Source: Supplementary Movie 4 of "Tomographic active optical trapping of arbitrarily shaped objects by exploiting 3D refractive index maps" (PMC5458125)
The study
The authors combine optical diffraction tomography, which measures the 3D refractive index of a sample without labels, with holographic optical tweezers. The measured 3D map is used to calculate a 3D pattern of trapping light, which can be updated during the experiment. They test how particles and cells behave in it.

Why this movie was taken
It applies the method to more than one biological object. The sample is human red blood cells from healthy donors, in buffered saline with 4% albumin, between albumin-coated coverslips. Two cells are targeted. Imaging light is 532 nm; the trapping laser is 1,064 nm. Single panel: rendered isosurfaces of refractive index. The red is a rendering colour, not a fluorescent marker, and the trapping light is not drawn. The x, y, z axes at lower left show the viewing direction; the rendered view itself may tilt, so compare with the axes. Tomograms were acquired at 100 Hz; playback speed is not stated. No clock or scale bar; a typical reconstructed volume is stated as 21.8 µm per side.

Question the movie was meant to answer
What happens over time to the position, orientation and shape of the two cells under the shaped trapping light?

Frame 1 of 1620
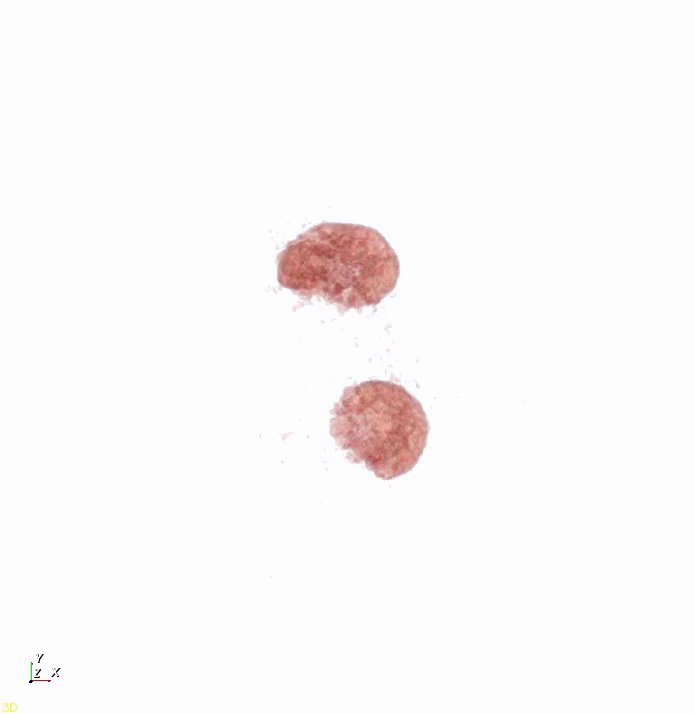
Two human red blood cells lie apart in albumin-containing saline, each a membrane-bound packet of concentrated haemoglobin without nucleus or organelles. Haemoglobin raises the cytoplasm's refractive index above that of the medium, which makes the cells visible without a label and gives the trapping laser something to pull on. A spectrin-actin network beneath the lipid bilayer resists shear, while surplus membrane area lets the cell bend and stretch at nearly constant area and volume. Red cells normally use this compliance to squeeze through capillaries and then recover their biconcave disc. Albumin on the glass and in solution limits adhesion and helps prevent crenation.

The experiment asks how this soft body responds when light is shaped to its own index map: a cell can shift, turn or deform to increase its overlap with the bright regions.

Viewed along z, the two cells do not touch. The one at higher y has an oval outline, longer along x, so it is probably a tilted disc or already somewhat deformed; the other is nearly round, as a disc seen close to face-on would be. Neither shows a clear central dimple. Their ragged edges probably reflect index values near the rendering threshold, not membrane damage. A single view cannot reveal whether the trap is already acting.

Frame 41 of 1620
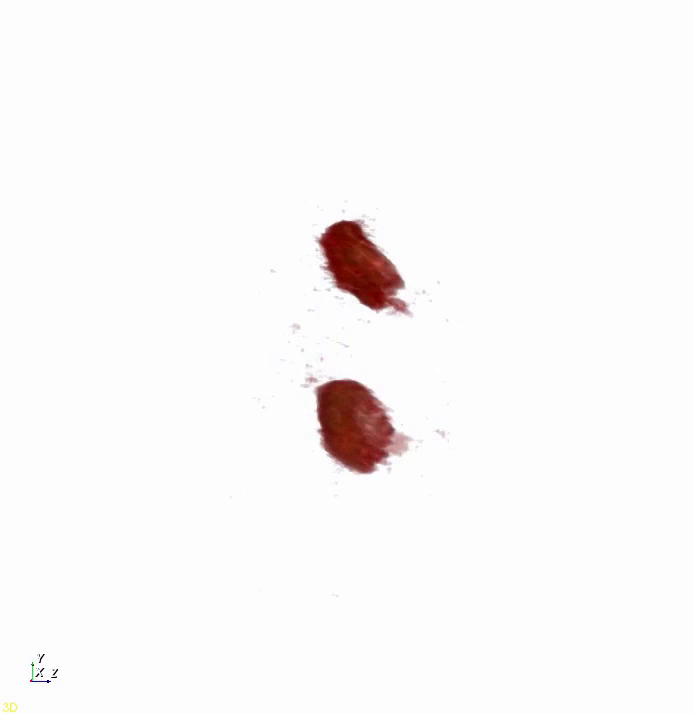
Neither cell has visibly moved or deformed. The viewpoint has turned to look along x, and both cells keep their positions and extents along y, so their narrower outlines are not evidence of squeezing, nor is their darker rendering evidence of more haemoglobin. The side view shows that the cells lie at similar depths, still separate.

The cell at higher y is a slab tilted obliquely in the y–z plane, roughly half as thick as it is long. This supports the tilted-disc reading: foreshortening explains its oval outline along z. The other cell is almost as deep as it is tall, which argues against my earlier suggestion of a nearly face-on disc; it is probably tilted too, or rounder, though weaker axial resolution may exaggerate its depth.

Free discocytes usually settle flat on glass, so these attitudes could reflect optical holding, but unfinished settling or contact with the glass would look similar in one instant.

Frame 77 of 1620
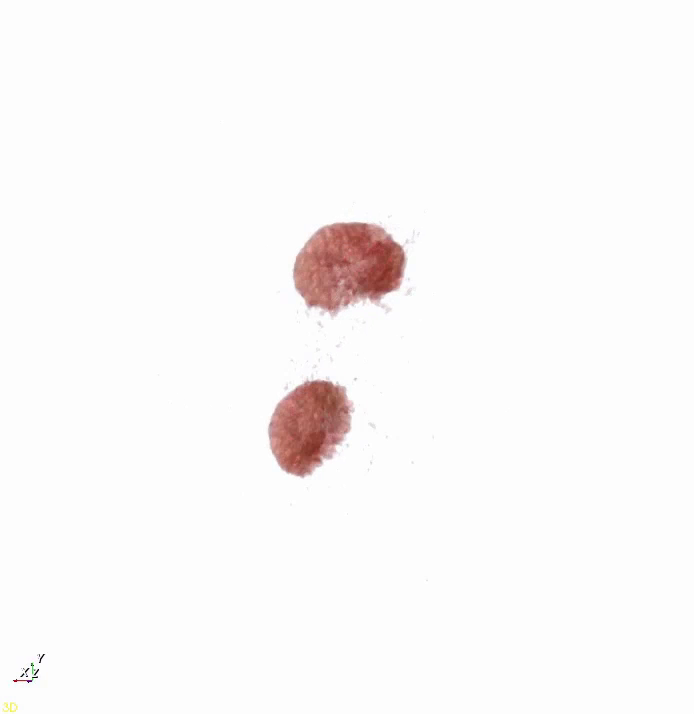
Both red cells are still holding position, attitude and shape. The view has continued turning about y to the far side, and each cell keeps its height and extent along y, so the changing outlines come from viewpoint, with no sign of cell rotation or stretching.

The turn helps settle the form of the lower-y cell. It broadens to a nearly round face at intermediate angles, then narrows to an oblique oval, as a flattened body would. This favours a tilted disc over my alternative of a rounder cell.

The higher-y cell shows a broad face with a pale, indented stretch on its margin toward its neighbour. This could be part of the discocyte's dimple or a bend in the soft membrane, but thin cytoplasm falling below the index threshold would look the same.

Because the whole turn may show a single tomogram, this steadiness does not yet demonstrate that the trap is holding the cells.

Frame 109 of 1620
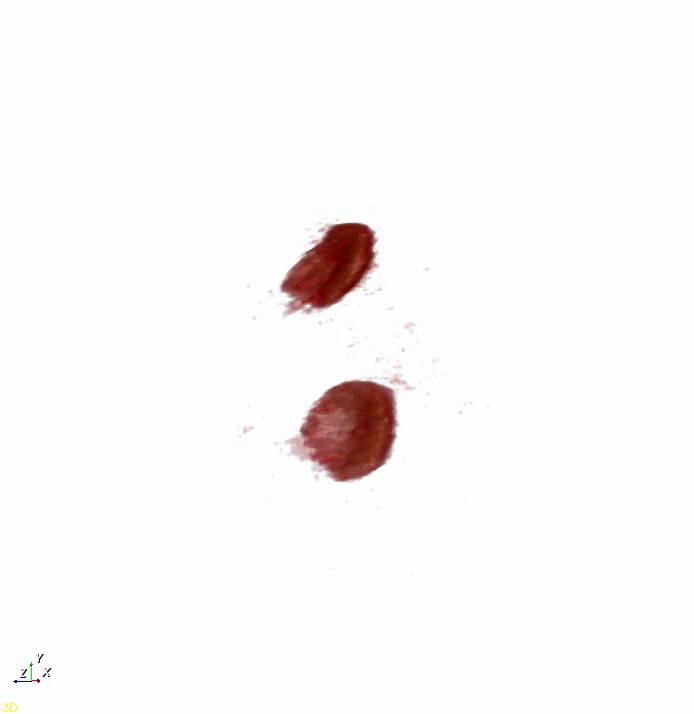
Both red cells still hold their position, tilt and shape. The view has turned on to look almost along x from the opposite side, and each cell keeps its extent and height along y. The higher-y cell therefore looks like a narrow slab because its flattened body is now seen nearly edge-on; the cell has not been squeezed. It slants through y–z, as in the earlier side view.

The new angle shows some surface relief. The lower-y cell has a pale patch on its higher-z side beside a denser band, and a lengthwise furrow separates two bands on the higher-y cell. These could be parts of a dimple and thicker rim, where the discocyte's haemoglobin layer varies in depth, or shallow membrane folds. Poor axial resolution is an alternative, since the wisps and ragged edges run mainly along z.

A trap response is still not demonstrated: the turn may still show a single tomogram.

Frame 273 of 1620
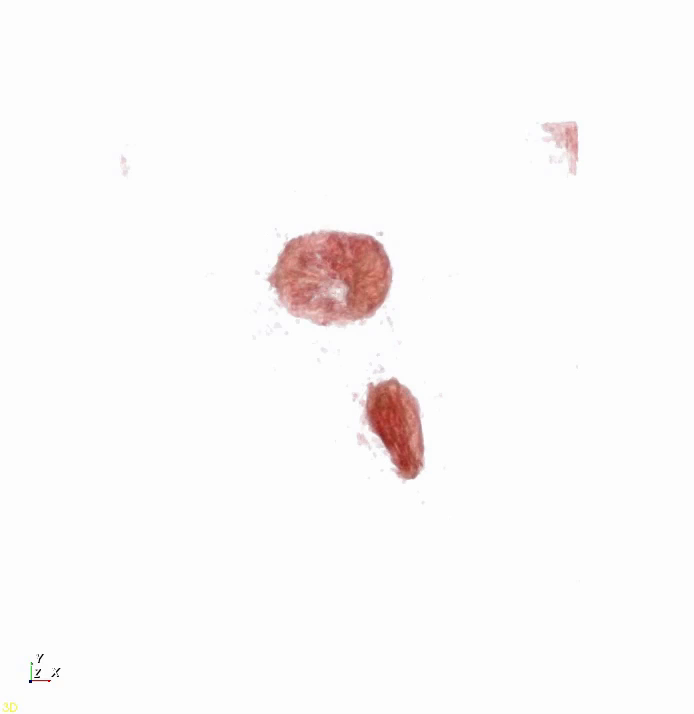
The lower-y red cell has changed its attitude: it has gone from presenting a broad, nearly round face along z to standing largely edge-on. Both states are seen along z, so viewpoint cannot explain the change. The preceding turn of the view ended on essentially the same picture it began with, so it showed one frozen tomogram and the real motion starts only afterwards. The cell keeps its extent along y while losing roughly 40% of its width in x, and its body now slants in the x–y plane. Its denser appearance fits a longer optical path through haemoglobin along z, as expected if a disc turns without losing volume. Its taper leaves room for some bending too.

The change is not one smooth swing. The cell narrows, abruptly looks broader and shifted again, then narrows to the edge-on form in a second step. The higher-y cell also turns for a while: at the same abrupt moment it becomes a narrower, denser oval with its long axis swung oblique, and it later returns, again abruptly, to a broad oval, slightly nearer its neighbour and with a pale off-centre patch, perhaps a dimple or thin cytoplasm below threshold. Material at the volume's edges also changes with the second jump, so both probably mark gaps in the recording, and the order of states is safer than their speed.

Optical torque is the probable cause, since turning could increase a cell's overlap with the shaped light; ordinary tweezers also turn flat discocytes parallel to the beam (PMC9867239). Passive tumbling remains possible. The cells' different responses argue against the whole sample simply turning.

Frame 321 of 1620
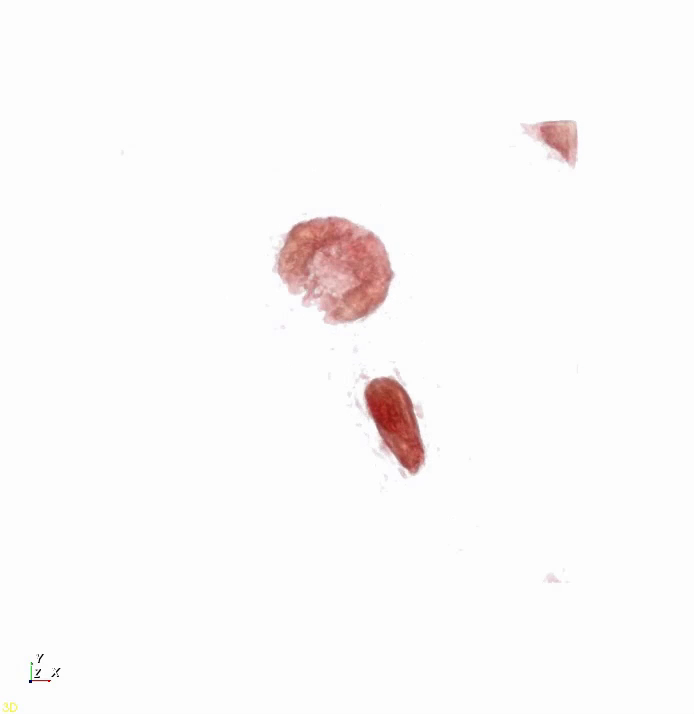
The higher-y red cell has probably turned its flat face further toward z, while its neighbour holds its edge-on attitude. Still viewed along z, the higher-y cell lengthens by little more than 10% along y but keeps nearly the same x width, going from oval to rounder, and its centre moves about 0.5 µm away from its neighbour, if the volume has its typical size. Rotation of a tilted disc about x would do this without stretching the membrane, although unbending could contribute. Most of the change comes early, followed by little further movement.

A pale centre inside a thicker, curved rim now favours a discocyte dimple. The break in the rim toward lower x and y is probably thin or poorly reconstructed cytoplasm below threshold; a hole that opened through the centre and filled again was likewise no membrane rupture.

The lower-y cell's steady slant makes free tumbling less likely. One cell facing z while the other stands on edge fits separate optical torques, though settling could also flatten the first.

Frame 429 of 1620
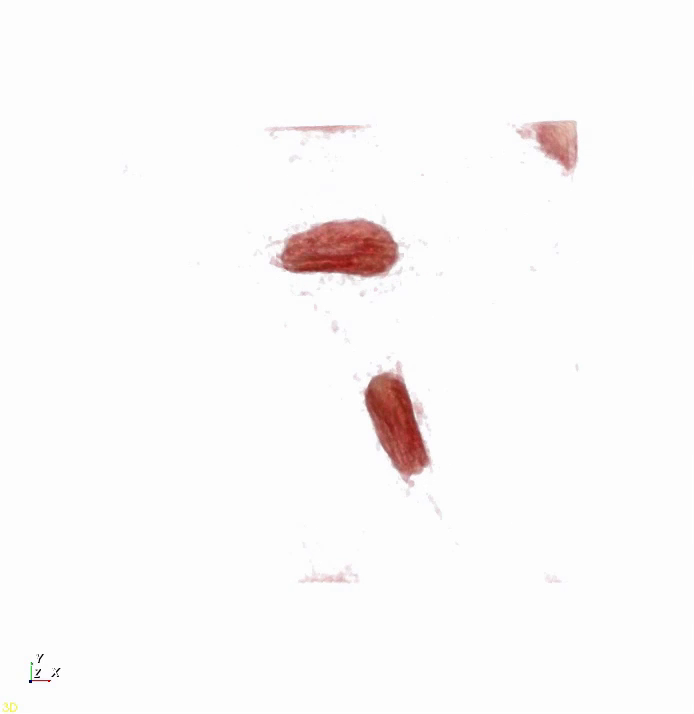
The higher-y red cell has now stood up on edge, joining its neighbour. Still viewed along z, it keeps its length along x but loses nearly half its extent along y, and it looks denser as light crosses more haemoglobin. A disc turning mainly about x explains this without stretching the membrane, though some folding could add to it. The cell first still shows a full round face, then narrows through an oblique oval before its long axis comes to lie along x. Its centre also shifts away from its neighbour.

The lower-y cell keeps its place and slant but tapers less, perhaps through a small roll or relaxation. This makes drift or flow of the whole sample unlikely. Settling, which I offered for the face-on attitude, would not lift a disc on edge, so optical torque, perhaps from an updated pattern, is the better explanation. The rim gap filled before the turn, supporting a threshold effect rather than damage.

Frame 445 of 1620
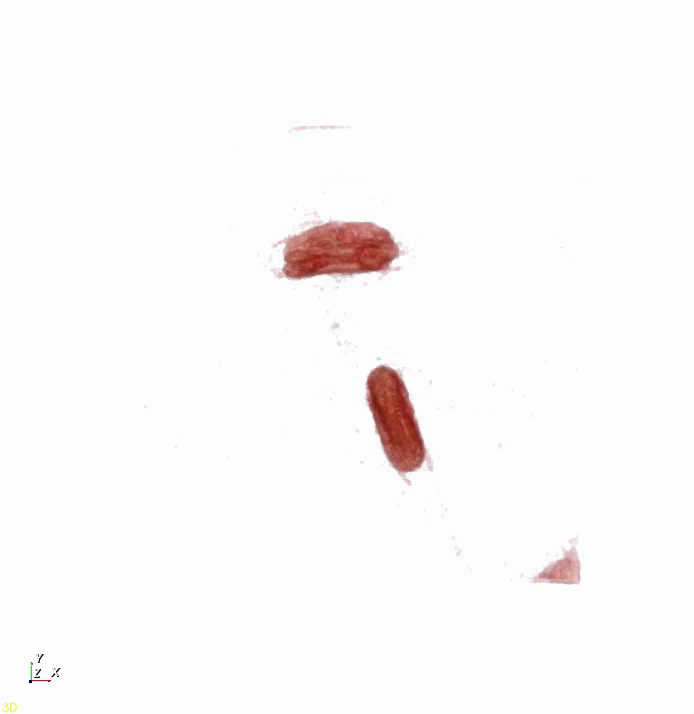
Both red cells stay upright on edge, and the only clear response is a late adjustment in the lower-y cell. Seen along z, its blunt, slightly tapered outline becomes an even capsule with nearly parallel sides and rounded ends, roughly three times as long as wide, while its slant hardly changes. A biconcave disc seen squarely edge-on has about these proportions because its rim hides both dimples. The cell has therefore probably completed a small roll about its long axis, though light that unbent or compacted the soft membrane could give the same profile.

The higher-y cell remains broader and banded lengthwise, consistent with a disc still tilted or gently folded; its shifting surface relief is no larger than the fluctuation between reconstructions.

The lower-y cell's change appears abruptly, together with the replacement of the partial objects at the volume's edges. That probably marks a jump in the recording or a pattern update, so its speed says little about how quickly the cell turned.

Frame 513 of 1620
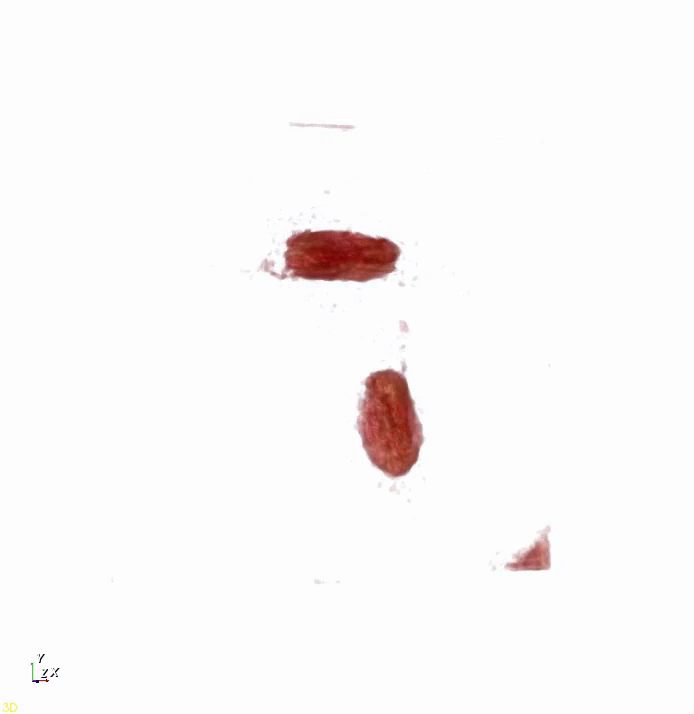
Both red cells refine their upright attitudes at the same moment, then hold them. While the view is still along z, the lower-y cell turns about z until its long axis lies about 7° from y, down from about 18°. The higher-y cell narrows by about 15% along y into a straighter band, as expected if the disc finishes rolling on edge, though unbending could contribute. Both adjustments happen together within a short part of the interval and then stop, while the object at the volume's edge stays put. That fits one update of the light pattern bringing each cell to a stable orientation better than continued tumbling. The discs now stand nearly perpendicular to each other.

The lower-y cell's late broadening is not relaxation: the view has begun turning about y, exposing its flat face. This supports an upright disc over a cell compacted into a rod, the alternative I left open. Its neighbour stays narrow along y, as a disc lying near the x–z plane would. Neither cell shows clear evidence of lasting membrane stretch.

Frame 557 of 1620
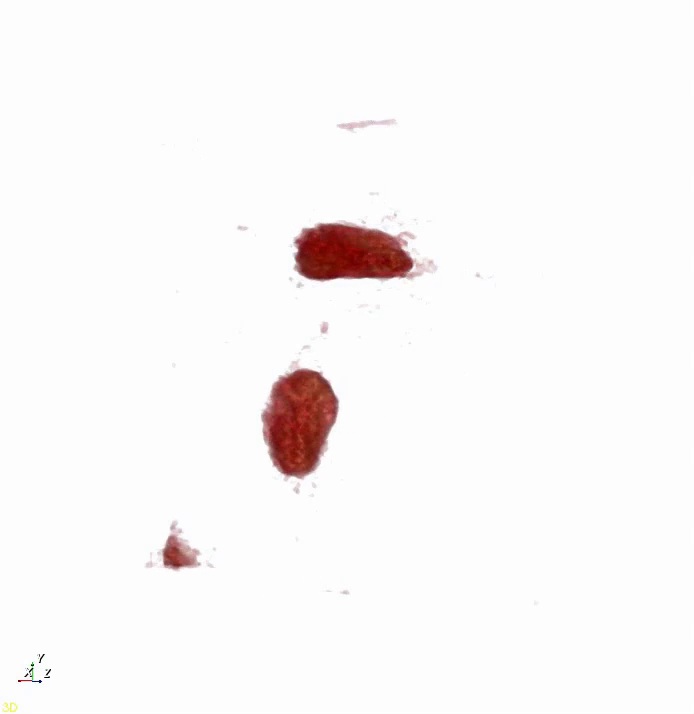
Both red cells hold their upright attitudes, and the view turning about y now shows them to be discs standing parallel to z at nearly right angles to each other. Seen along x, the lower-y cell presents a full, nearly round face about as wide along z as it is tall along y. It is therefore a disc in the y–z plane, which rules out the compacted rod, and the light has caused no obvious lasting elongation. Its later narrowing comes from the view turning past x.

The higher-y cell stays thin along y throughout, so it lies near the x–z plane. Along x it forms a wedge, blunt at lower z and tapering toward higher z, which suggests some remaining bend or uneven rim, though poor axial resolution could exaggerate this.

Standing along the probable beam axis should keep more haemoglobin within the light. Because the turn may again show a single tomogram, it confirms orientation but not continued trapping.

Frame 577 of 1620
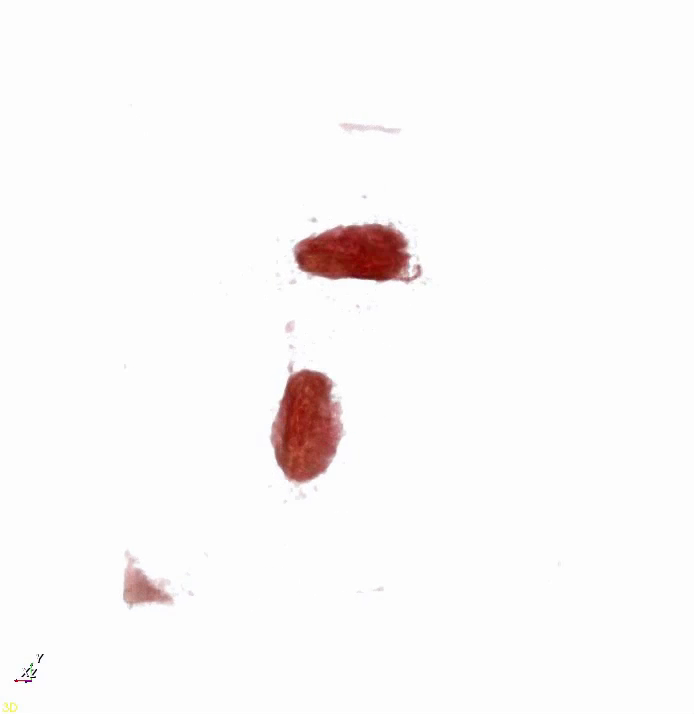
Neither red cell visibly moves or changes shape; the view turning about y crosses the z axis from the far side and supports the upright attitudes already inferred. The lower-y cell narrows to an even band as the view passes along z, then broadens again while keeping its extent along y. This is what a rigidly held disc containing the z direction would show, not light squeezing the cell and then releasing it.

The higher-y cell keeps roughly the same length and height through the turn, so its broad plane still lies near x–z. From the far side its edge away from the neighbour is arched while the other is almost straight. The same cell had nearly parallel sides seen along z from the near side just before the turn, and the rendering uses perspective, so a flat disc tilted by only a few degrees, with part of its round rim exposed, would produce this arch. A gentle bend or uneven rim thickness, which the compliant spectrin-supported membrane allows, remains possible but is not needed. Continued holding cannot be judged if this is still a single tomogram.

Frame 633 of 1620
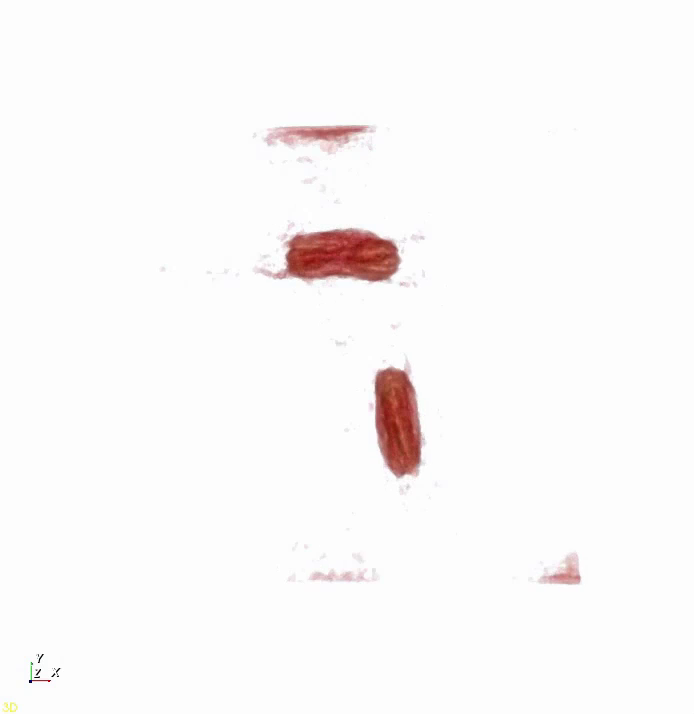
Both red cells keep their upright attitudes as the view completes its turn about y and returns to look along z. Seen along x from the opposite side, the lower-y cell again shows a nearly round face, then narrows to the same edge-on band, still within about 10° of y. Its disc form therefore holds from both sides, with no sign of lasting stretch. The pale, ragged notch on its lower-z rim is probably thin or poorly reconstructed cytoplasm, not membrane damage. The higher-y cell again tapers toward higher z.

The turn ends on almost exactly the picture it started from, down to the specks in the medium, so it showed one frozen tomogram: it reveals form and attitude in three dimensions but nothing about holding. Only at the end, when the partial objects at the volume's edges change, does time resume. Both targeted cells are still in place then, a first, brief hint of continued holding, too short to exclude slow drift.

In this new tomogram the higher-y cell's side toward the neighbour is slightly hollowed and the opposite side slightly arched, where the frozen one had nearly parallel sides. A gentle bend could have begun, though part of a dimple showing at the rim could look similar.

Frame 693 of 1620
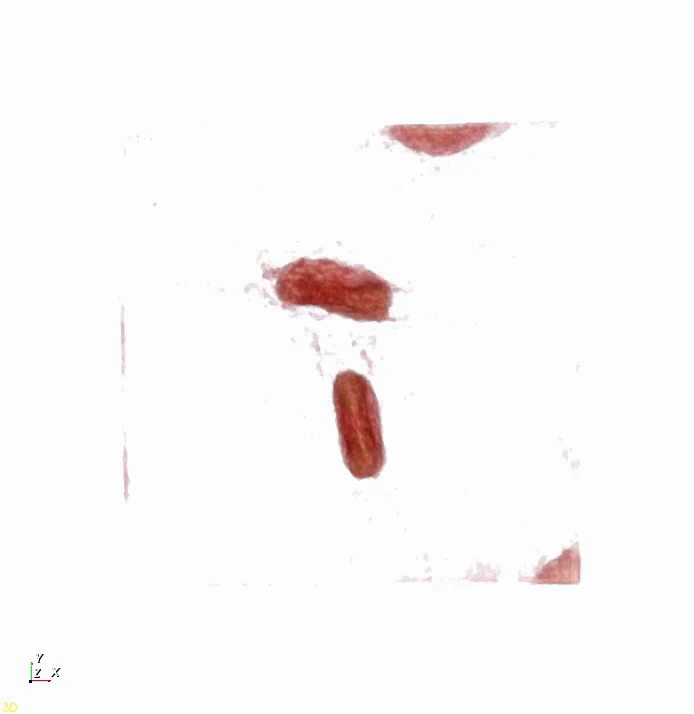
The trap now appears to carry the two red cells independently, the clearest evidence so far of active trapping. Seen along z, the lower-y cell shifts first, toward lower x by nearly 2 µm if the volume has its typical size, then stops. Later the higher-y cell moves about 1.5 µm toward its neighbour, reducing the gap by more than a third. The objects at the volume's edges stay put during each step, which argues against flow or stage motion. The light pattern was probably repositioned, pulling each haemoglobin-rich body along. The lower-y cell's step leaves its neighbour unmoved, but the higher-y cell's approach is accompanied by a retreat of the lower-y cell of about 0.4 µm; fluid pushed ahead of the advancing disc or a slight change in its own trap could cause this. Between the two steps the edge objects change abruptly while both targets stay, again suggesting holding across a recording gap.

Both discs travel roughly broadside, where viscous drag should be high, yet the lower-y cell is a smooth edge-on band again after a brief wobble, without lasting stretch. The higher-y cell deepens its hollow slightly before moving, supporting a gentle bend. It then turns by several degrees about z and looks thicker and ragged, perhaps from uneven drag, partial rolling or blur if it is still moving.

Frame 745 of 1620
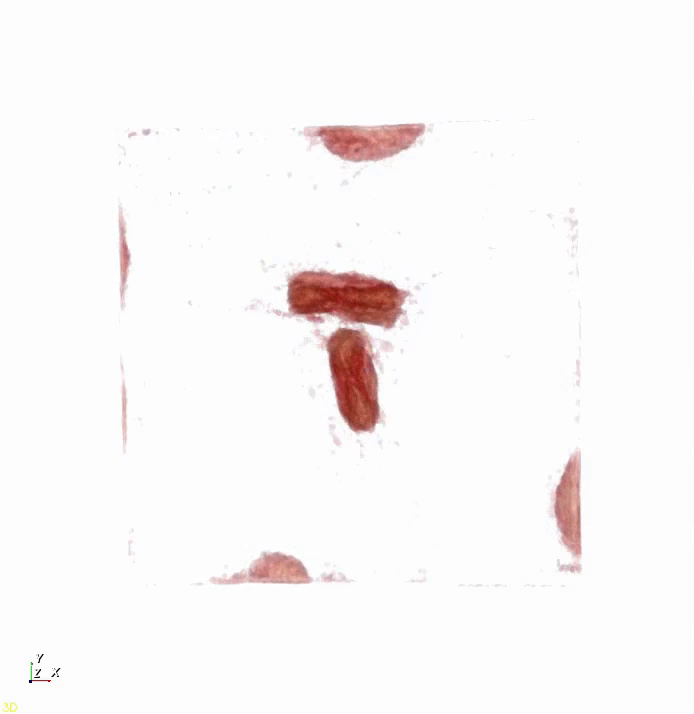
The trap is bringing the two red cells together, this time by moving the lower-y cell lengthwise toward its neighbour. The higher-y cell first finishes its own step, loses much of its recent tilt about z and becomes a cleaner band, so its earlier ragged thickening was probably transient. The lower-y cell then advances about 2 µm along y, if the volume has its typical size, shrinking a gap of a little over 2 µm to a narrow slit and forming a T. It covers most of the distance quickly and slows near the end.

Neither the higher-y cell nor the objects at the volume's edges follow, so flow is unlikely and a repositioned light pattern probably pulls one cell alone. Edge-first travel should meet less drag than broadside, and the disc keeps its length; its slant straightens by a few degrees in transit and then returns to nearly the value it began with. The higher-y cell shows no clear dent or recoil, so pressing contact or adhesion is not demonstrated. Before this approach the edge objects change abruptly while both targets remain, suggesting holding across a recording jump.

